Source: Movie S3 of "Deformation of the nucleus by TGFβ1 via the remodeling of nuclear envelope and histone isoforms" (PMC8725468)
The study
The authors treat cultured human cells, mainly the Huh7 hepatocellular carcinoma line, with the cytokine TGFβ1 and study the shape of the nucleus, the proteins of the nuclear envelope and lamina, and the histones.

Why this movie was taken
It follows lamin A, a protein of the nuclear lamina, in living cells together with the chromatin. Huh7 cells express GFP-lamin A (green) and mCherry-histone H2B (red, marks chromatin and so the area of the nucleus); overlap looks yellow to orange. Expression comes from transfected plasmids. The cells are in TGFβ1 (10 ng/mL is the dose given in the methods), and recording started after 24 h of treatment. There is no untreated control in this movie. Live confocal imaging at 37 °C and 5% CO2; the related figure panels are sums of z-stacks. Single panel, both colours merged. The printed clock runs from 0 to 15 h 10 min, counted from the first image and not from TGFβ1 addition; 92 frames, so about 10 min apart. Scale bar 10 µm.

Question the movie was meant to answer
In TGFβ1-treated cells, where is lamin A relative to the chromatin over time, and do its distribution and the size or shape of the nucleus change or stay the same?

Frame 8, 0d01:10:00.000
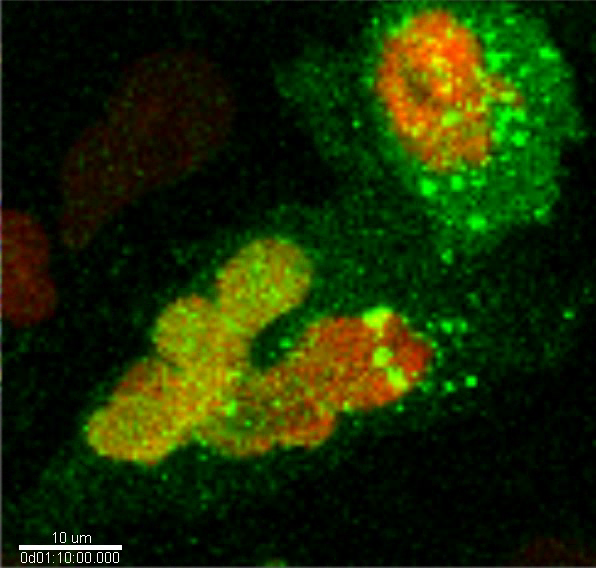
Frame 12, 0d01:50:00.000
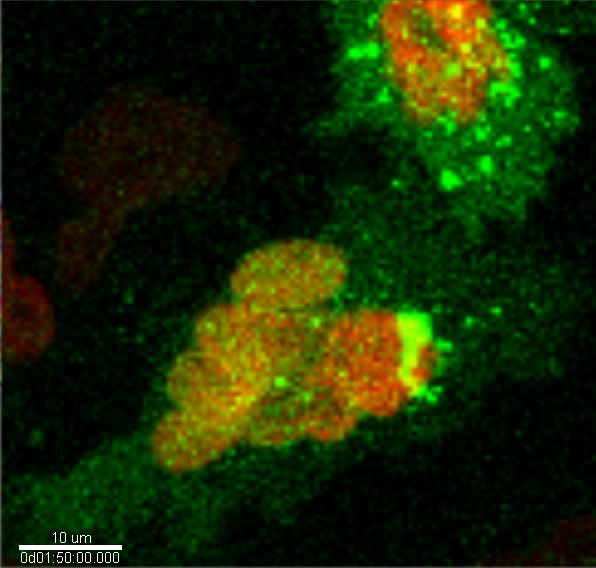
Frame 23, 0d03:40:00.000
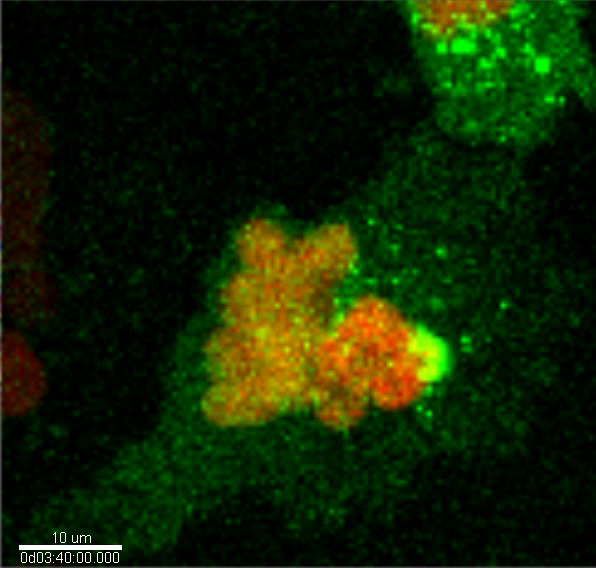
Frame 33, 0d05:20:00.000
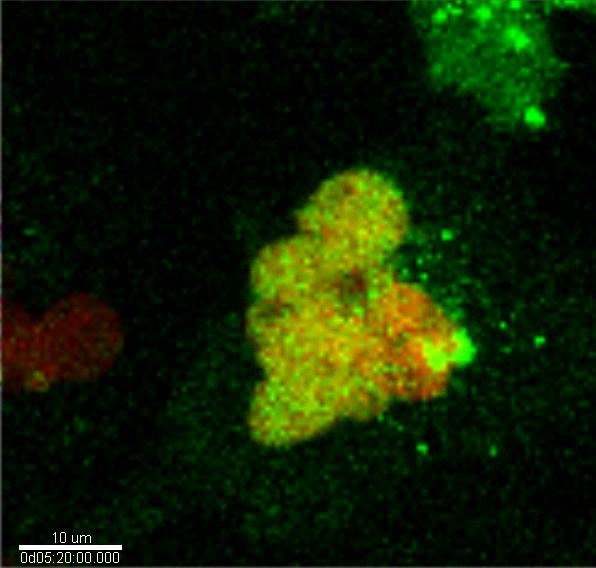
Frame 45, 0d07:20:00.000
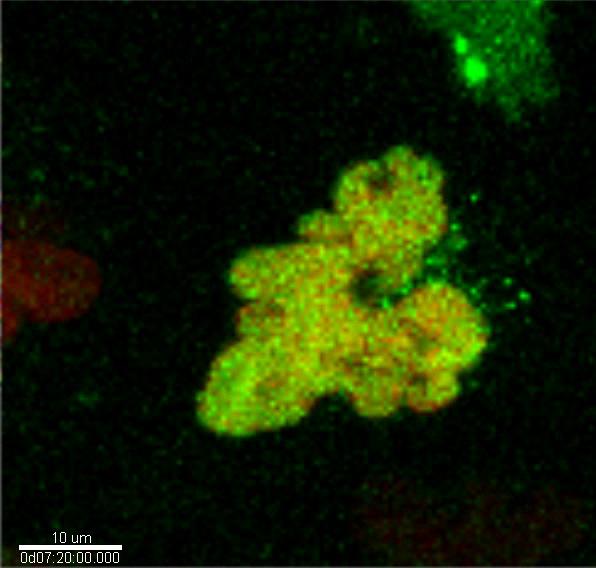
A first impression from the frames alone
One interphase nucleus loses lamin A to the cytoplasm and recovers it, twice, from two different lobes. Seen: one lobe abruptly loses GFP-lamin A but keeps H2B, dense lamin A clumps form at its tip, the cytoplasm fills with lamin A, and nuclear lamin A later returns as the cytoplasm clears. The whole sequence repeats about 10.5 h later in another lobe. Chromatin never condenses, so mitosis does not explain it. Known: transient envelope rupture produces such leakage and lamin A scars in other cells. Inferred: in TGFβ1-treated cells, lamin A location is a cycle of leak, scar and re-import rather than a fixed state. The background does not mention this.

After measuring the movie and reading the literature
A nucleus bursts, leaks lamin A, and recovers
In one TGFβ1-treated liver cancer cell, the nucleus springs a leak in one lobe and about 10.7 hours later in another, each time spilling lamin A, forming a bright lamin A clump and then recovering; the source paper already shows and plots both events.

What cannot be tested comes first: this movie carries no leakage or repair reporter and has no untreated control. Rupture is therefore inferred in this cell, and whether TGFβ1 changes its rate is outside the movie.

What is seen is clear. In 1 nucleus, 2 of 2 main episodes follow the same order. At 10-20 min the right-hand lobe loses half its GFP-lamin A in one step (155 to 76) while the opposite arm hardly changes and histone stays. The cytoplasm brightens in the same frame and the rest of the nucleus drains slowly. A dense lamin A cap grows until about 150 min, and nuclear lamin A is largely back by 440 min. At 650-660 min another lobe repeats this (142 to 79) and recovers in about 2 h. Two minor clump episodes follow at about 320 and 870 min, only the first with measurable leakage. No frame is spliced or repeated, and chromosomes never condense.

Rupture followed by resealing and re-import is the best reading. In S5B, GFP-NLS leaves the nucleus in the same frame as a lamin A clump appears and then recovers (88 to 75 to 115). In S4A, lamin A falls in one region, 57 to 35, clumps form, and it returns to 63, while the other half of the nucleus is unaffected. In the LMNA-knockout movie NLS leaks and does not return. Measurements against a neat story: S5B shows no lobe-restricted lamin A drop, and its cytoplasmic ring does not clear; the nucleus shrank 28% after the first rupture and not at all after the second.

The finding is not new. The abstract says the envelope ruptures and reforms; Fig 3C shows this nucleus at 20, 150, 660 and 690 min with arrowheads at both sites; Fig 3D plots all four clump peaks; Fig 3F,G provide the NLS check the first reader proposed. Repeated rupture in single lamin A/C-deficient nuclei (PMC4962089) and BAF-dependent recruitment of nucleoplasmic lamin A to ruptures (PMC8909658) are also published.

One side result is left: histone signal brightens in the ruptured lobe in 3 of 4 events, but not in S5B. Summed z-stacks cannot tell compaction from thickening, so I give it about 12%. Overall: real, correctly read, already reported.

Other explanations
Mitosis: about 1%; chromatin never condenses and only one lobe loses lamin A at first, unlike the condensed mitotic chromosomes in S1 and S2.
Lamin A disassembly by phosphorylation without rupture: about 5%; does not explain simultaneous NLS leak in S5B, but NLS was not imaged in this cell.
Focus drift, bleaching, splice or scaling: under 1%.
New synthesis as the main source of recovery: about 10-15%; cytoplasmic fall and nuclear rise coincide, but compressed, possibly scaled data cannot balance the books.
Overexpression or lamin fragility as contributor rather than TGFβ1 alone: about 20%, not testable here; endogenous lamin gaps in Fig 3B argue it is not the whole cause.

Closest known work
Nearest: PMC8725468, the source (opened): same nucleus, same two events, same interpretation; nothing in the submitted finding is left as new.
PMC4962089 (opened, passages): repeated NLS leak and recovery in single lamin A/C-deficient nuclei, slower recovery in repeat rupturers; differs in cell type and reporter.
PMC8909658 (opened, passages): nucleoplasmic GFP-lamin A recruited to laser ruptures via BAF, peaking at about 10 min; here clumps last hours and ruptures are spontaneous.
PMC8928808 (opened, passages): several rupture sites in one nucleus at high curvature, scars counted after constricted migration; no time course of lamin A return.
PMC9617480 (abstract only): nucleoplasmic lamin C accumulates at laser ruptures.

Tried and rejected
Whole-nucleus clump threshold: rejected for frames 1-3 because the bright arm exceeds it; lobe counts used instead. The 'opposite arm' box in event 1 is unreliable after about 260 min as the nucleus rotates. First S5B segmentation merged neighbours late (area 80k to 117k px); repeated with a tighter mask, whose early areas (45k-71k px) still vary. My earlier statement that S5B shows lobe-restricted lamin A loss is withdrawn: measurement does not show it. Shrinkage as a general result of rupture: rejected, event 2 shows none. H2B rise as a constant feature of rupture: rejected, 3 of 4. Searches gave no closer paper.

